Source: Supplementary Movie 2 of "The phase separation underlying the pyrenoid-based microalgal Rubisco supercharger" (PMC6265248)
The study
The authors work with pure proteins in a test tube, not cells. They mix the carbon-fixing enzyme Rubisco with EPYC1, a repeat protein abundant in the pyrenoid (the Rubisco-containing compartment of algal chloroplasts), and ask how the two behave together and which parts of each matter. Complete Rubisco has eight large and eight small subunits.

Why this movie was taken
It tests the role of the small subunit. The starting mixture has Rubisco large-subunit cores lacking small subunits (SeL8, from the cyanobacterium Synechococcus PCC6301, 2.5 µM), EPYC1 (1.25 µM) and a little EPYC1-GFP (0.1 µM). Purified small subunits from the green alga Chlamydomonas reinhardtii (CrRbcS, 4 µM) are then added. Single panel: grey is differential interference contrast, green is EPYC1-GFP fluorescence. Filming starts 10 s after the addition, one image every 2 s, played at 10 frames per second (20x real time). Scale bar 15 µm. There is no printed clock.

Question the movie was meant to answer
Does adding small subunits affect the appearance of the protein material, and if so, how and how fast?

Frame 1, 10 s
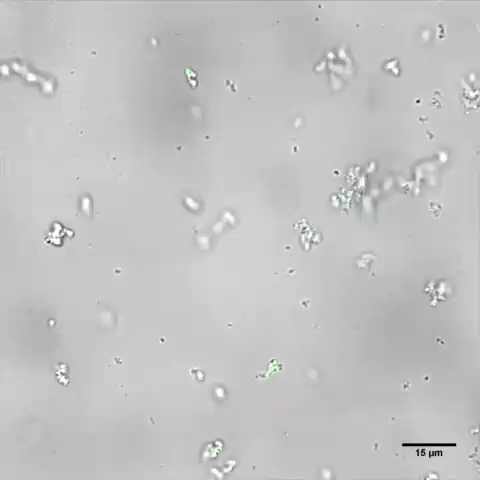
Rubisco and EPYC1 are the two main parts of the pyrenoid matrix. Rubisco's eight large subunits form a barrel-like core that carries the active sites, and four small subunits cap each end. EPYC1 is a flexible, positively charged repeat protein. Other work shows that each EPYC1 can bind several Rubiscos and each Rubisco several EPYC1s, and this many-to-many weak binding lets the pair separate from solution as a liquid. In the alga, EPYC1 binds mainly through helices on the small subunit. Here the cyanobacterial cores start without caps, so the algal small subunits just added can dock onto them and supply those surfaces. The test is whether that changes the material.

At 10 s, the protein is mostly in irregular, branched clusters of micron-sized and smaller grains, with scattered specks between them. Touching grains have kept their separate outlines instead of fusing and rounding up, which suggests a sticky, solid-like aggregate more than a fluid. The smooth, bright blobs are mostly out of focus, so they are not good evidence for droplets. EPYC1-GFP is clear in only a few clusters, confirming EPYC1 there, but its faintness elsewhere does not exclude it. Small subunits have already had 10 s to act, so this is probably close to the starting state, not strictly before it.

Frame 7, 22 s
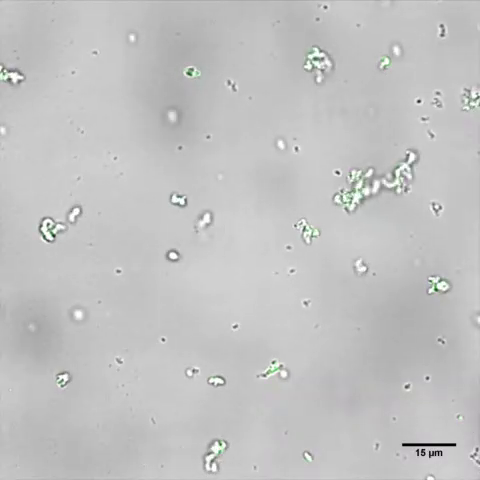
The first aggregates appear to be softening. Several have become more compact, with fewer, smoother lobes, including small grain clusters resting near the large branched network that barely drift, so focus alone is a weaker explanation for them. Docked small subunits probably give EPYC1 sites it can bind and release, letting grains rearrange and begin to fuse. Surface tension would then pull them together. Most large clusters are still irregular, so this is early and partial.

The large network also draws in. Its free tip moves steadily toward the anchored end, so the chain shortens from about 33 to 26 µm while the tip sinks into focus. Lowering a raised arm should lengthen its outline seen from above, so the chain is probably contracting or folding, perhaps as its grains gain mobile bonds. Drift of the floating arm could contribute. Elsewhere, floating pieces settle and come together. Smooth suspended bodies remain slightly out of focus, so an oval one about 3 µm long is not yet evidence for a droplet.

EPYC1-GFP shows in many more clusters, including some already sharp at 10 s. This could mean EPYC1 is concentrating there, but settling into the fluorescence focal plane could also produce it.

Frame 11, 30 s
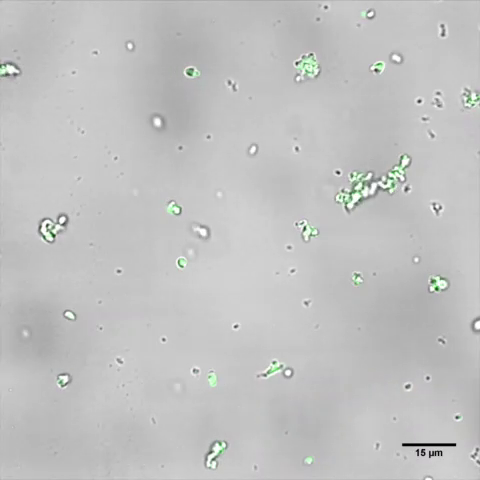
Over these eight seconds, settling changes the scene more than remodelling does. As floating bodies sink, EPYC1-GFP appears in them: the smooth body that was oval at 22 s has no clear signal until about 26 s, then shows it strongly by 28 s, when it reaches the glass. EPYC1 was probably there all along, so most of the rising signal is better read as arrival in the fluorescence plane than as recruitment. On the way down that body looks oval, then pointed, then round, so it is tumbling and its outline says little about its shape.

A two-lobed floating body lands against the C-shaped cluster by about 26 s and stays there. Sticky surfaces, probably EPYC1 bridging Rubisco on both sides, would hold it, but no merging is visible yet.

The large network is still branched, and the compact cluster beside it changes little, although the network keeps shortening, by about 2 µm. A few smaller clusters look slightly more compact, though rotation could explain some of this. Any softening is therefore too slow to erase micron-scale lobes in eight seconds. Small subunits may still be penetrating and docking, or the newly bridged EPYC1–Rubisco material may be too viscous to round up quickly.

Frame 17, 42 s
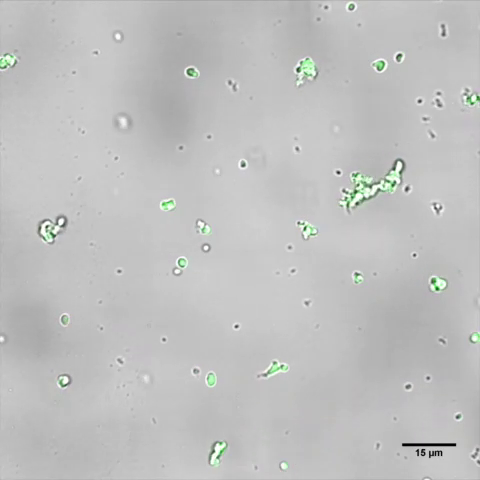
The EPYC1–Rubisco material is now visibly coalescing, most clearly in clusters resting in place, where tumbling is a poor explanation. The compact cluster below the large network merges its grains into about three smooth lobes, the segmented rod loses several of its notches, and the network's free arm ends in a smooth finger. This fits small subunits supplying EPYC1 with sites it can bind and release, so molecules exchange partners and surface tension evens out the surface. The fine notches go first, since small features need the least material moved; the network's overall branching persists.

A floating body beside the elongated, forked aggregate makes contact at about 34–36 s and stays. EPYC1-GFP drops to about half at the join, so this shows adhesion, not fusion.

The body that reached the glass at 28 s, a little under 3 µm wide, now rests without drifting and looks round, better droplet evidence than shapes seen while tumbling. The C-shaped cluster, with its attached body, changes little, so softening is uneven, perhaps because small subunits penetrate or dock at different rates.

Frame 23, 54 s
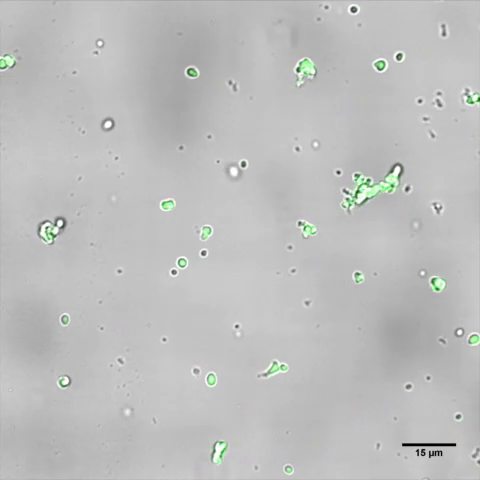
The EPYC1–Rubisco material now flows over several microns, and the large network joins in. Its trunk grains merge into a smoother, thicker body, its side branch gathers into a few rounded beads, and its ragged end shortens, all without tumbling. The cluster above it smooths into a rounded head with a still grainy tail, and the compact cluster below closes the gaps between its three lobes. Surface tension is probably driving this, with small subunits giving EPYC1 reversible bridges. Micron-scale grains take roughly ten seconds to blend, suggesting a viscous liquid, though small-subunit docking could also set the pace. The body attached to the forked aggregate keeps a distinct boundary about 20 s after contact, so the two have stuck without clearly fusing.

The C-shaped cluster still lags. Small chains of specks on the glass also keep their shape, although small liquid grains should round fastest; they may be stuck or still solid. Their lack of EPYC1-GFP says little about composition. Small bodies about 1 µm wide show EPYC1-GFP while sinking at 44–48 s, then lose it within seconds as they come to rest as round droplets, so the fluorescence plane probably lies slightly above the glass.

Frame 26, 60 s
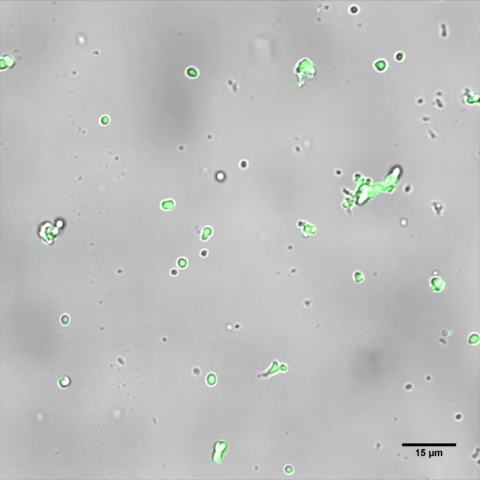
The EPYC1–Rubisco material keeps flowing, slowly, and the change is clearest in the large network. Its free arm thickens into a smooth sausage as the small bumps at its base are absorbed, and the trunk grains gather into a broader mass. The bridge between the two loses its bumps but stays about 3 µm wide. Surface tension is probably smoothing the finest curves first, as in a viscous liquid, without yet moving enough material to fill or thin the bridge. The beads on the side branch remain separate, as do the lobes of the compact cluster below. One small angular body near the upper smoothing cluster becomes rounder while staying in place, consistent with relaxation.

A body of roughly 2.5 µm also settles. EPYC1-GFP appears along one edge by 56–58 s and across it by 60 s, supporting arrival in the fluorescence plane over recruitment. It looks nearly round, but it tumbled on the way down, so its shape is weak evidence.

The C-shaped cluster and the body touching it remain distinct, so contact does not guarantee rapid fusion.

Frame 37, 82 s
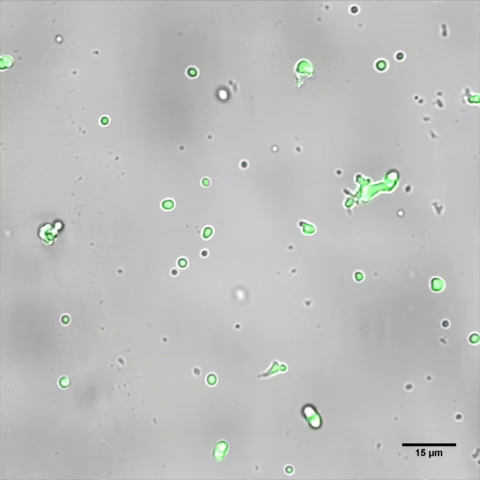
The EPYC1–Rubisco material now behaves much more like one viscous liquid, and whole shapes relax as well as surfaces. In the large network, trunk and free arm join into one smooth body carrying continuous EPYC1-GFP, while beads on the side branches merge into fewer, rounder ends. The bridge between trunk and arm begins to fill in, as surface tension would do to a concave neck, and the whole network shortens by about 2 µm.

The three-lobed cluster below becomes nearly one body with a small nub. The body that stuck to the forked aggregate at about 36 s finally opens a bridge to it by about 76–82 s, so fusion can follow contact after some 40 s. Resting oval or angular bodies 2–3 µm wide become rounder, whereas the network stays elongated. That size dependence fits viscous relaxation, since larger shapes must move material farther. Small subunits probably keep EPYC1's bridges exchangeable, though no control without them is shown here.

The C-shaped cluster and the upper cluster's tail still lag, so conversion is uneven. The two-lobed body arriving at 78–82 s is still settling and rotating, so its smoother outline cannot yet be called fusion.

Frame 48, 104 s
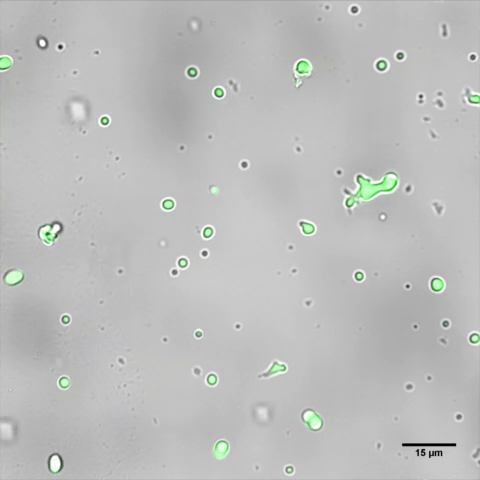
Surface tension keeps drawing the EPYC1–Rubisco material into simpler shapes, now on the scale of whole lobes. In the large network, the beads on the side branch that rises from the trunk merge into a single blunt arm, while one bead at the base stays separate. The teardrop body below loses most of its nub, and the bead on the forked aggregate blends into it through a widening neck. The two-lobed body has settled by 86 s, so its filling waist is now better evidence for slow fusion than its tumbling outline was at 82 s.

The lumpy C-shaped cluster also relaxes, slowly. With its attached body it shortens from about 8.4 to 7.8 µm while its inner grooves fade and its edge evens out. Small subunits may penetrate this thick mass slowly, or its viscosity may set the pace.

A body roughly 5–6 µm long arrives already smooth and oval from several angles. Conversion therefore probably also happens in suspension, without needing contact with the glass. One small body that keeps bobbing gains and loses EPYC1-GFP, again tying signal to height rather than recruitment.

The upper cluster's tail barely changes. Its material probably still lacks enough docked small subunits, or is more tightly packed or stuck to the glass.

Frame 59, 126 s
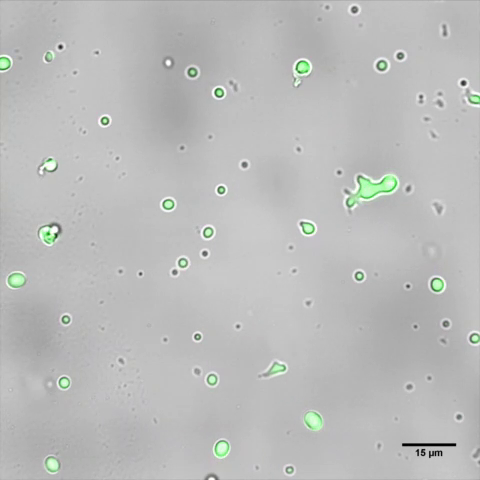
Surface tension completes a fusion here: the settled two-lobed body fills its waist and becomes one smooth oval by about 118 s, shortening from roughly 7.5 to 6 µm. Lying in place since 86 s, it took roughly half a minute to merge, the clearest sign yet that this EPYC1–Rubisco material is a viscous liquid, with small subunits probably keeping its bridges exchangeable. The large network relaxes more slowly. Its free arm gathers into a rounder head, the neck behind it widens, and its rising side arm broadens into the trunk, while the bead at its base stays separate.

The lumpy cluster keeps contracting. Its attached body sinks into the outline, which shortens from about 7.8 to 7.0 µm, and the inside becomes smoother though still uneven. Material once slow to soften is therefore still converting.

A body sinking near this cluster looks smooth until it comes into focus at 126 s with a grainy tail, on glass that showed no specks there. It probably carried the tail down, so sticking to glass need not explain why such tails lag; grains short of docked small subunits or more tightly packed fit better. The upper tail barely changes.

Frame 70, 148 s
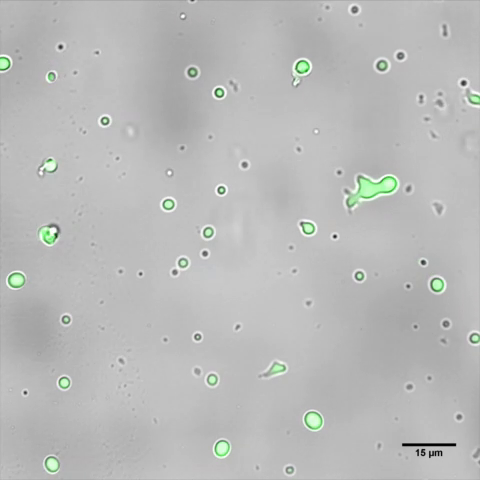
Surface tension now finishes rounding whole droplets of EPYC1–Rubisco. Two settled oval bodies about 5 µm across become nearly circular without moving, one near the lower edge and one below the lumpy cluster. The change builds gradually over about 20 s, which fits slow viscous relaxation better than tumbling.

The large network relaxes further. The bead at its base, separate until now, joins the trunk through a smoother neck with continuous EPYC1-GFP. Its side arm keeps a pointed tip, as does the teardrop body below. Stiff, unconverted remnants could hold these corners out, but so could adhesion: in the companion movie of complete Rubisco with EPYC1, which is liquid from the start, drops merging on the glass also keep angular and elongated shapes.

The lumpy cluster becomes nearly as wide as long as its attached body is drawn in, and its edge evens out further, so its conversion looks slow rather than blocked. The grainy tails stay as they were.

Several small round droplets lose EPYC1-GFP without shrinking, while large ones nearly keep theirs. Bleaching should dim both, so a slow shift of focus away from the glass, where small droplets lie low, explains this better than EPYC1 leaving.

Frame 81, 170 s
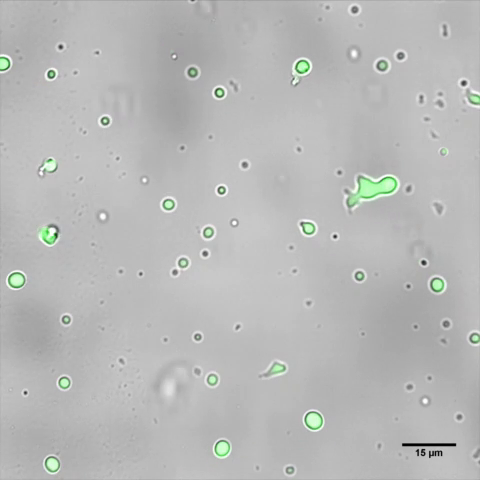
Relaxation of the EPYC1–Rubisco material is slowing, because most settled droplets are now nearly round and surface tension has little excess surface left to remove. The oval droplets near the lower edge and below the lumpy cluster round up only slightly. The large network still flows: the neck between its trunk and rounded head fills a little, giving a straighter, thicker body. Its larger size should make it slower, but its pointed side arm and grainy foot hardly move, and neither do the teardrop's tip or the tails. Stiff remnants or contact with the glass probably hold these places.

Fresh material is still sinking from above. One small droplet near the right-hand specks gains EPYC1-GFP by about 162 s as it comes into focus, again fitting arrival in the fluorescence plane. Other small bodies drifting in already look round, though blur can hide corners, and a large one remains too far out of focus to judge.

The lumpy cluster keeps its uneven interior, so its conversion remains incomplete.

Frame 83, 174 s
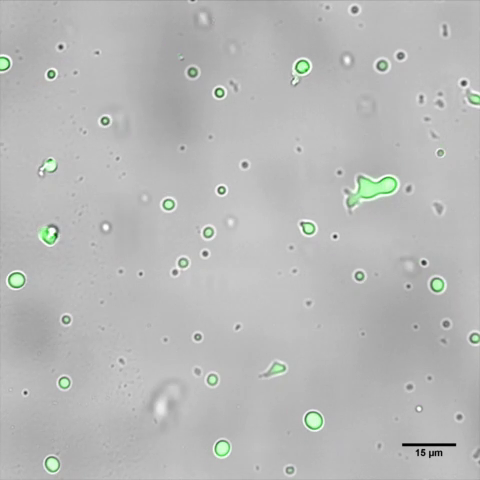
The settled EPYC1–Rubisco material shows no clear change over these four seconds. The large network keeps its shallow neck and pointed side arm, the teardrop keeps its tip, the lumpy cluster its uneven interior, and the tails their grains. Such a short interval cannot separate very slow flow from true arrest, because fusion of a two-lobed body into a 6 µm oval took about half a minute earlier.

The motion is in the suspended droplets. One near the lower right sharpens as it drifts about 3 µm, probably sinking, while two near the middle blur and fade, probably moving away from focus. Thermal motion or weak currents can therefore outweigh settling for micron-sized droplets. The small droplet near the right-hand specks is still moving, and its EPYC1-GFP signal falls by about half at 172 s and partly returns by 174 s. Its arrival at about 162 s was thus not final settling, and the rapid reversal again fits height better than EPYC1 exchange. The large floating body remains too blurred to judge.

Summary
Rubisco and EPYC1 assemble through many weak bonds, and their texture depends on how readily those bonds exchange. At 10 s, cores and EPYC1 sit mostly in branched, grainy aggregates, as expected of a sticky solid. Algal small subunits docking onto the cores probably give EPYC1 sites it can bind and release, so the material begins to flow and surface tension reshapes it. Softening is hinted at by 22 s, when the large network has drawn in from about 33 to 26 µm, and clear by 42 s, when grains merge into smooth lobes. By 82 s many small bodies are round and the large network is largely smooth. A two-lobed body, settled by 86 s, becomes one oval by about 118 s and keeps rounding slowly afterwards. By 174 s the settled material is mostly round droplets, but the network is still elongated and tails, tips and specks persist. Material kept sinking throughout, so most of the early rise in EPYC1-GFP signal reflects arrival in the fluorescence plane, not recruitment.

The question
Yes: after small subunits are added, the protein material changes from grainy aggregates to smooth, mostly round, liquid-like droplets. Fine texture is largely lost by about 40–60 s, small bodies round up by about 80 s, and larger ones take two to two and a half minutes. The frames at 10, 42, 82, 126 and 174 s show this, best in bodies that stay in place, such as the large network and the compact cluster below it. The end state resembles the companion movie of complete Rubisco with EPYC1, where round, fusing droplets are present from its first frames. The movie answers appearance and timing clearly but cause only partly. It shows no untreated or buffer-only control, nothing before addition, and no direct view of docking. Conversion is also incomplete.

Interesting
EPYC1 is present in the aggregates at 10 s, yet its known Rubisco-binding motifs contact only the small-subunit helices of the algal enzyme [PMC9833052]. It may stick to bare cores, perhaps through charge or through surfaces the small subunits normally cover. I am moderately sure, because some docking had already begun. Testing cores alone, EPYC1 alone, different salt concentrations and EPYC1 helix-binding mutants would help.

Tails and pointed tips resist rounding beside fluid material. They may lack docked small subunits, contain damaged protein, or adhere to the glass. Their weak EPYC1-GFP cannot decide this, because small droplets that glow while sinking also go dark on reaching the glass, and fully liquid drops in the companion movie keep corners there. The persistence is clear; the cause is a guess. Labelled small subunits, photobleaching recovery and passivated glass would separate these.

Larger bodies relax more slowly, and the lumpy cluster draws in its attached body only gradually, shortening from about 8.4 to 6.2 µm between 82 and 174 s and remaining uneven. A body that stuck to the forked aggregate at 36 s opened a bridge only after some 40 s. Viscosity, small-subunit penetration, or both could set the pace. I am fairly sure of the size trend, unsure of the limit. Varying the small-subunit dose, and timing fusion between fully formed droplets, would tell.

